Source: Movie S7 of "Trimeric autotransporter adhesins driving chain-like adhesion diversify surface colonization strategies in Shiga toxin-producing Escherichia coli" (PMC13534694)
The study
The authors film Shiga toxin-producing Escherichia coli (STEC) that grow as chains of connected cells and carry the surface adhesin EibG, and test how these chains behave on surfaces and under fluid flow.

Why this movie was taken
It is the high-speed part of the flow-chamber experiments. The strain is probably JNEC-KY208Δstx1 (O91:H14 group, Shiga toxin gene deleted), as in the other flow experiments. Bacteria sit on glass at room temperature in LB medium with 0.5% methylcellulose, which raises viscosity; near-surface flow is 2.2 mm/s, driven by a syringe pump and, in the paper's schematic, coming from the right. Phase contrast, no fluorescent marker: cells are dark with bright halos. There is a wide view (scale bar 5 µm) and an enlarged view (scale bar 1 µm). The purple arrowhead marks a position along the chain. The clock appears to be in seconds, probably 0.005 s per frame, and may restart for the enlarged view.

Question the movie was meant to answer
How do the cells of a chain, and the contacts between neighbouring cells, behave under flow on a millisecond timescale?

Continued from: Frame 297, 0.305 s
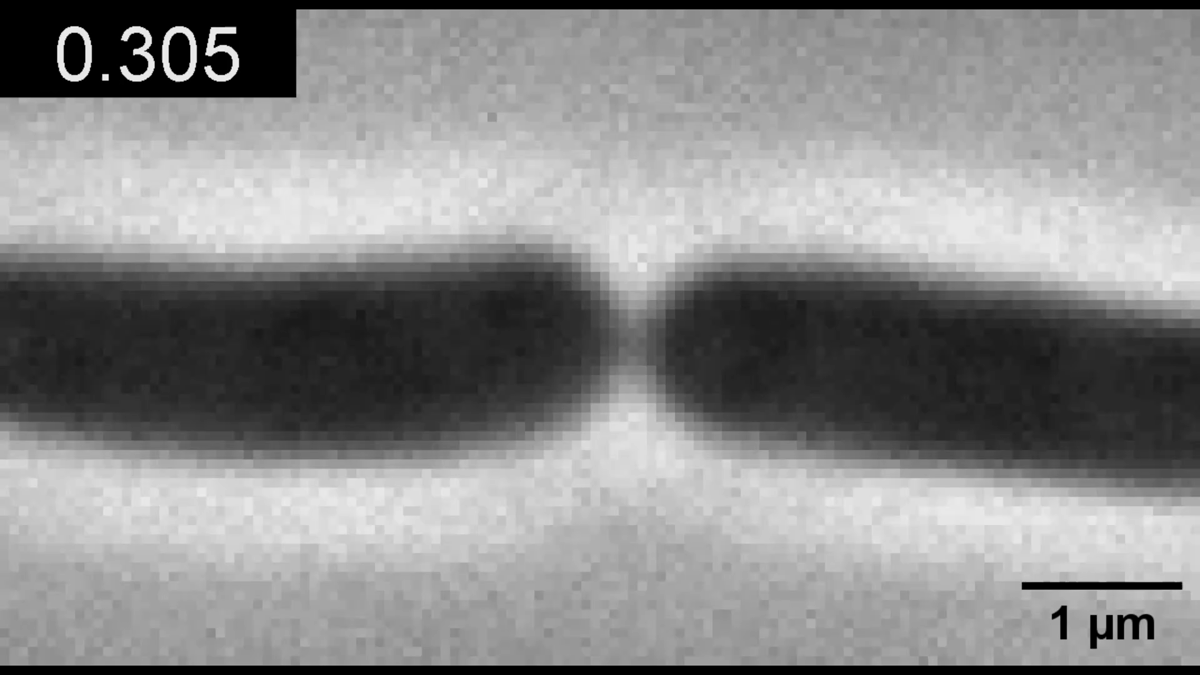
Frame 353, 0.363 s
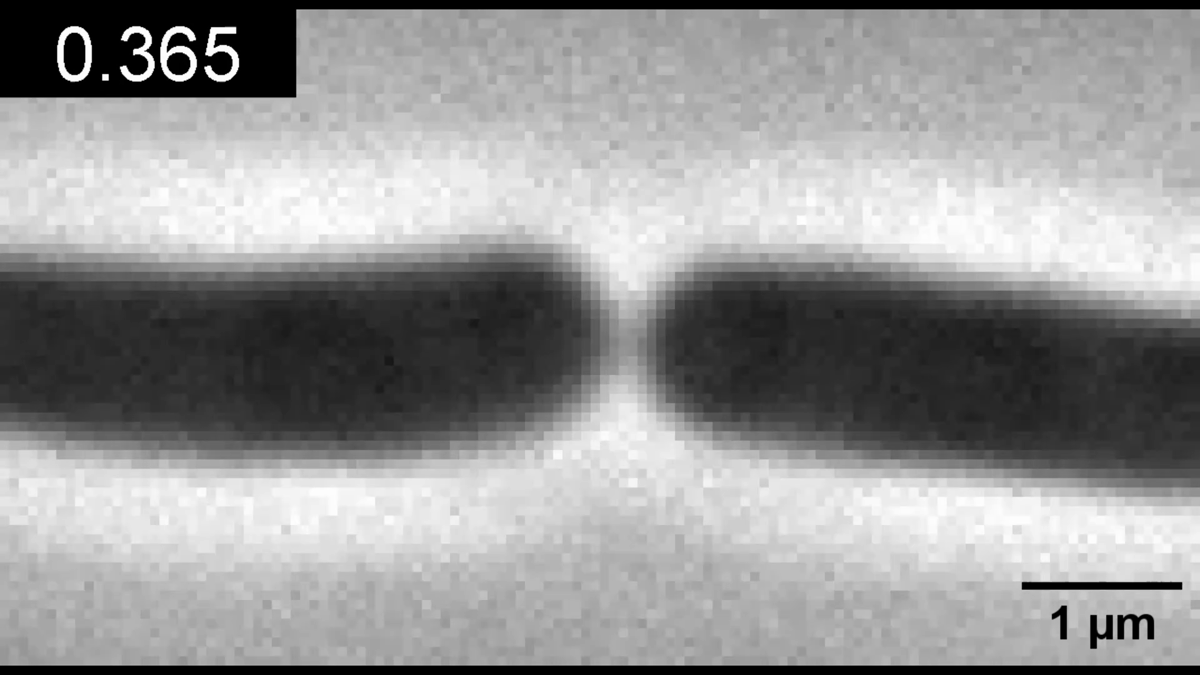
The joint holds for most of this interval and begins to yield at its end. From 0.305 to about 0.345 s on the movie clock neither cell moves and the angle between them stays the same, so there is no slow stretching or rocking for 40 ms. The faint dark bridge between the poles starts to pale at 0.350 s, and by 0.355 s the downstream cell has slid about 0.05 µm down the flow, along its own axis. By 0.365 s it has moved slightly farther and the bridge is paler still. The upstream pole does not follow.

The shift is about one camera pixel, but it persists from image to image, and in the wide view at the same times all seven downstream cells shift by a similar amount while the two anchored cells stay still. It is therefore a real opening of this joint, in the direction of drag. Some surface links, possibly EibG, may have let go or been stretched, shifting more load onto the rest; glass contacts under the seven cells may also have slipped and passed their share of the drag to this joint. The rods keep their shape, so the give lies at the contact.

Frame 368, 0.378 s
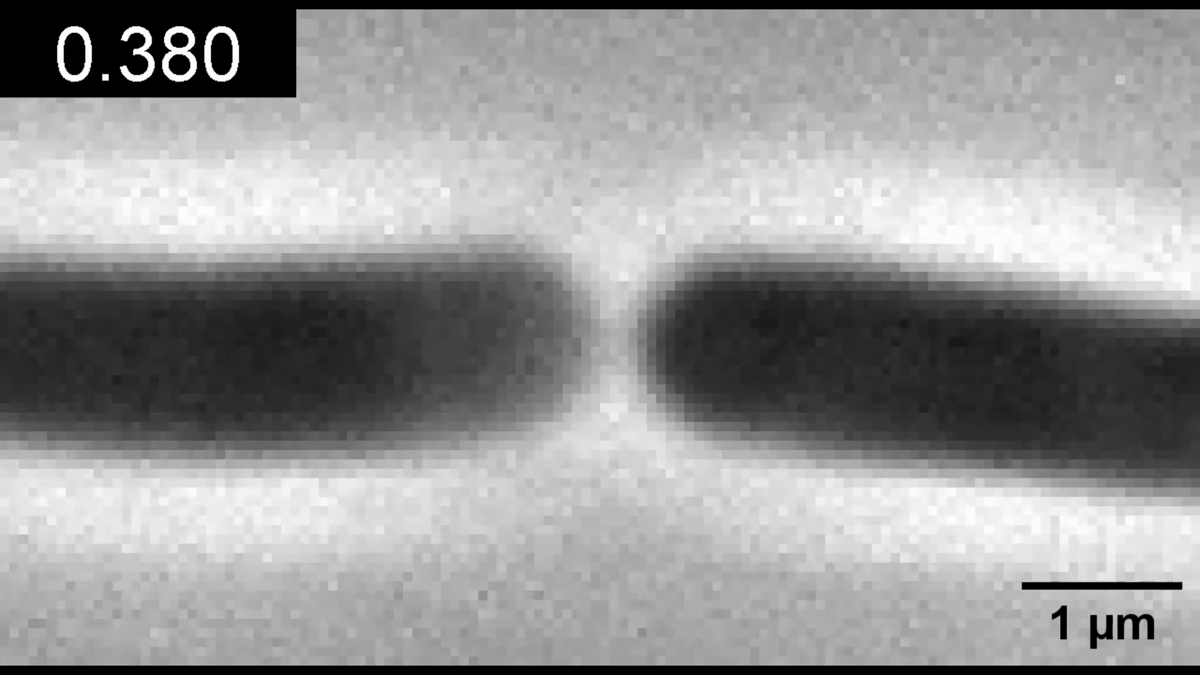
The contact goes from slow opening to complete failure. At 0.370 s on the movie clock the downstream cell sits about 0.06 µm from its original place, and by 0.375 s about 0.11 µm; the bridge between the poles pales almost to the brightness of the surrounding fluid, while the upstream pole stays where it was. The joint is thus creeping apart rather than moving as a unit. At 0.380 s roughly the last 1.6 µm of the downstream cell turns gradually paler toward its tip while its sides stay sharp. This is best read as motion during the exposure: the cell stayed in place for more than half of it, then slid away along its axis. At about 1 mm/s, that takes between 1 and 2 ms.

Opening by 0.1 µm took about 25 ms, and release then took a few milliseconds at most. The upstream pole shows no visible recoil, and no tether is resolved. This fits surface links, possibly EibG, being lost or stretched one after another until the rest fail together as each loss overloads its neighbours.

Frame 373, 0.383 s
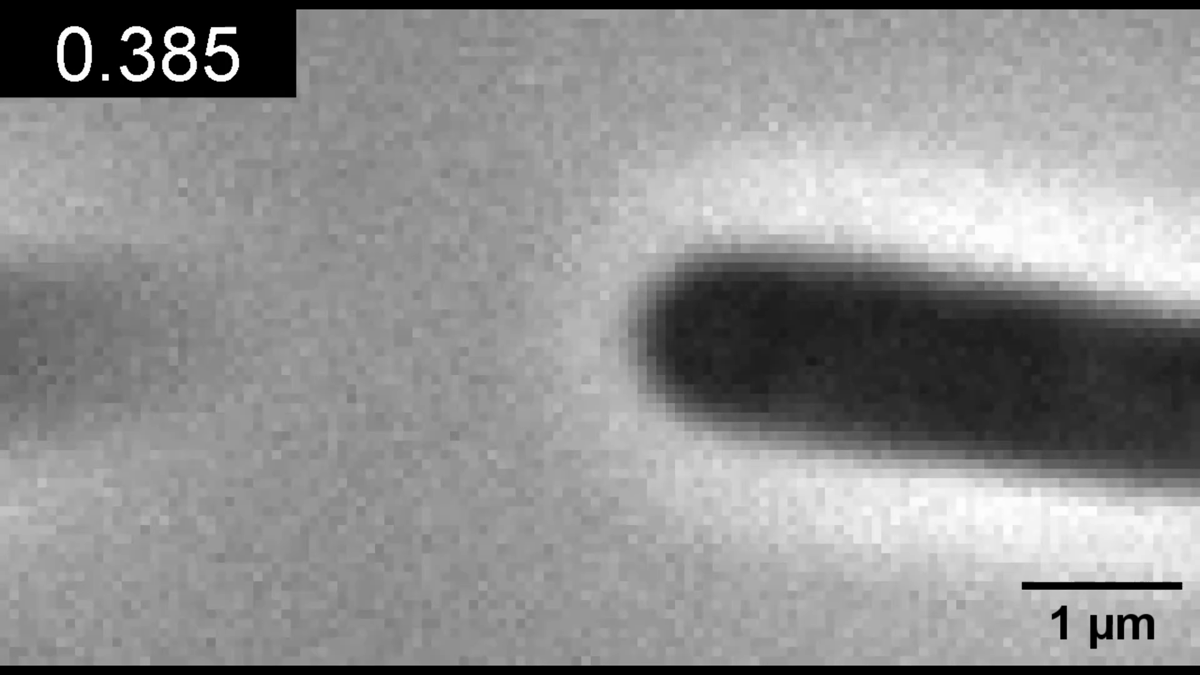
The joint has now separated completely: the downstream cell is carried away along its own axis while the anchored cell stays put. By 0.385 s on the movie clock, fluid at least 2 µm long separates the poles. The leaving end is a pale smear still on its original line, so the lost cell slid straight off rather than hinging away first. The smear's position and gradual fading fit roughly 1 mm/s, as in the wide view, so the cell reached drift speed within a few milliseconds, as expected where viscous drag dominates.

The upstream pole is smooth and rounded, with no visible stump or thread, which fits parting at surface links, possibly EibG, rather than tearing of a shared wall. Nanometre-scale fibres would not be seen. It shows no clear elastic recoil; any shift is about one camera pixel, and losing the neighbour's halo could alter its apparent edge. The cell's grip on the glass therefore outlasted the pole-to-pole contact.

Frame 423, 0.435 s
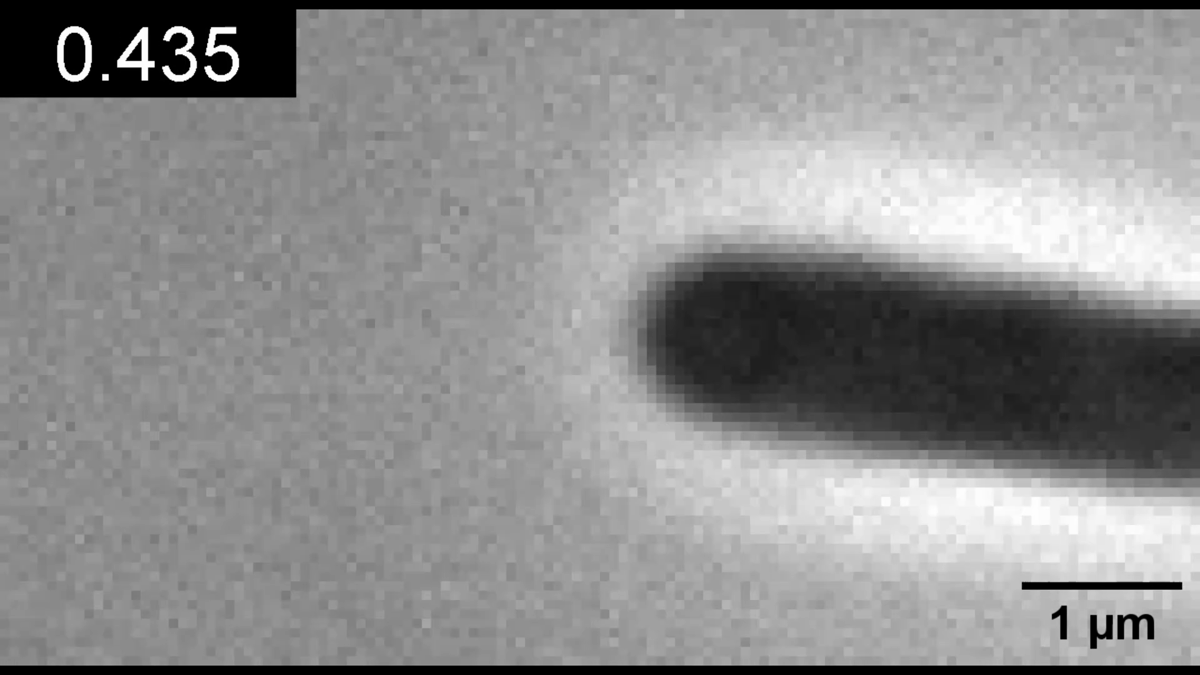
The anchored cell simply stays in place after the break, and the lost chain does not come back. By 0.390 s on the movie clock the leaving cell has cleared this view. Its trailing end therefore moved at least about 1 µm in 5 ms, consistent with the roughly 1 mm/s drift already measured. No tether visibly slows it or holds it back.

From 0.390 to 0.435 s the new pole keeps its rounded outline, angle and focus, with no shift beyond about one camera pixel. Delayed elastic recovery in the cell or its glass contacts is therefore either absent or too small to see. A rod held at one flexible point would probably wobble, so this stillness suggests several contacts along the body, although flow along its axis would also steady it. The glass beneath the lost cell looks bare, so any weak contacts there left no visible residue. EibG may remain on the exposed pole, but phase contrast cannot show it.

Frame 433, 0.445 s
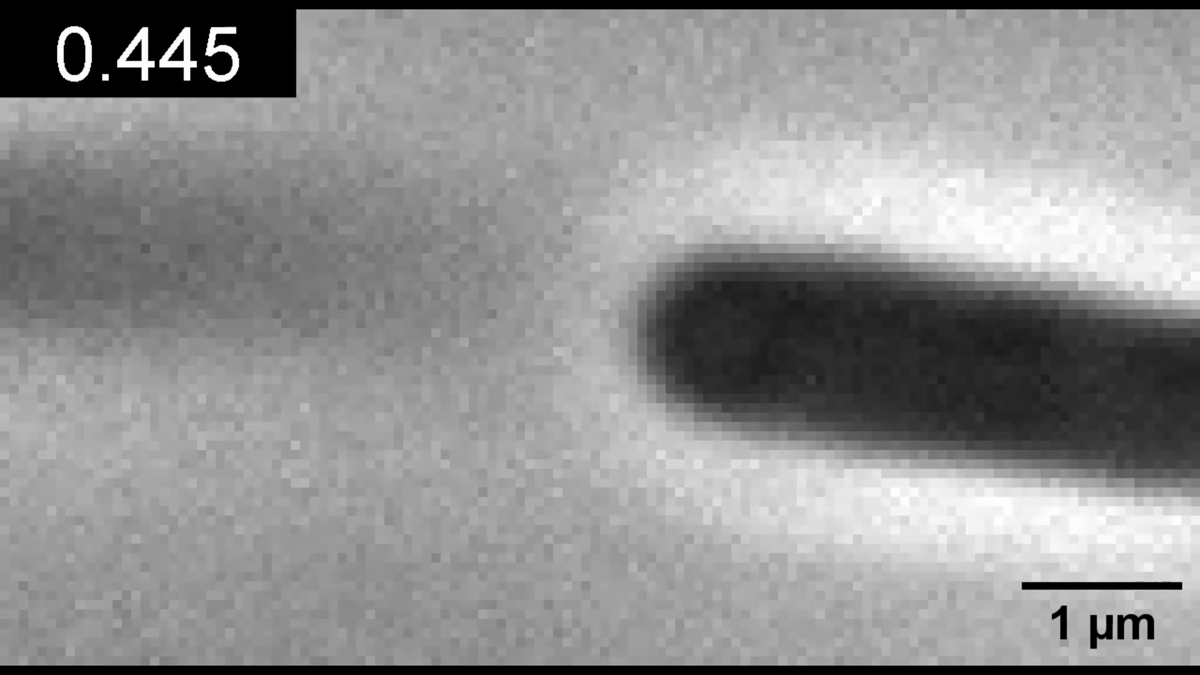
The anchored cell withstands a near miss: a drifting piece passes along its side and new pole, and it stays put. At 0.440 s on the movie clock a blurred shape lies beside and just beyond the pole, with another faint patch farther upstream, and by 0.445 s a smear is leaving downstream. In the wide view at the same times, both patches belong to one elongated streak that moves about 8 µm in 5 ms, or 1.7 mm/s. The later smear is therefore its trailing part, and the patches are probably one tumbling cell or a linked pair. It comes from upstream, so it is not the lost piece returning.

Even its sides are blurred and it moves faster than the freed chain did, which suggests that it travels above the glass. The drop in the anchored cell's halo at 0.440 s reverses at once, and is probably optical overlap. The anchored cell's outline and angle hold, so any passing flow disturbance causes no visible rocking. Nothing attaches to the exposed pole, but with contact doubtful this does not test whether EibG there remains sticky.

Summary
STEC rods joined pole to pole act as a multicellular filament: turgid, walled cells stay rigid while small contacts at their poles allow bending and carry load to cells gripping the glass. EibG probably helps to link the poles, as other work finds it concentrated there (PMC12511318), but it was not labelled.

From 0.000 s on the movie clock, a nine-cell file held at its upstream end while its downstream cells bent sideways, by nearly 0.8 µm at the end pole by 0.090 s. Part of the neighbouring tangle crept from about 0.225 s and let go at 0.270 s; at 0.280 s the loop itself parted, and its remaining arm sprang upstream onto the file's end cell, which swung away by 0.355 s. From about 0.350 s the arrowhead joint opened by about 0.1 µm, and at 0.380 s it parted. The seven downstream cells left as one straight piece at roughly 1 mm/s and were out of view by 0.440 s, while the two upstream cells held through 0.570 s. The enlarged view, replaying 0.295–0.445 s, shows the same slow opening and full separation by 0.385 s. Afterward the anchored cell neither visibly recoiled nor captured passing cells.

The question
The movie answers much of it. It shows clearly that cells keep their shape, that joints bend within tens of milliseconds, and that one contact yields slowly and then fails abruptly. In the enlarged view the junction is unchanged from 0.295 to 0.345 s, opens by about 0.1 µm between 0.350 and 0.375 s while the anchored pole stays still, departs during the 0.380 s exposure and is fully separated at 0.385 s. In the wide view the seven downstream cells shift together while their own joints keep their spacing, and they leave together, so those joints survive. It does not show which molecules failed, how links stretched at the nanometre scale, how much force the joint carried, or whether weak glass contacts slipped first. This file gives one clearly resolved break, and the loop's parting is blurred, so it cannot give typical joint strength.

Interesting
1. The break lies between the firmly held pair and seven cells that slid together before leaving. Drag from all seven may add up at this joint, so anchorage could set fragment size. Confidence is moderate: the slide shows that the seven were not rigidly stuck by then, but not whether glass contacts or the joint yielded first. Mapping many breaks against glass contacts by interference reflection microscopy, across flow rates, would test this.

2. The tangle's remaining arm sprang upstream within about 5–10 ms of losing its load at 0.280 s, reached the file's end cell and probably pushed it aside. Linked cells may store elastic energy in bent joints or rods, and one break may disturb neighbouring chains; the file broke 100 ms later, though a causal link is not shown. Confidence is moderate for recoil, low for any role in the later break. Bending isolated chains with optical tweezers, with and without EibG, and timing their recoil would test the storage.

3. The contact opened by about 0.1 µm over 25 ms, then parted within a few milliseconds without a visible tether. Its links may be lost or stretched in succession until the rest fail cooperatively. Confidence is high for the two-step timing, low for the mechanism. Faster imaging with labelled EibG, force spectroscopy of cell pairs and EibG variants could separate link failure from glass detachment.

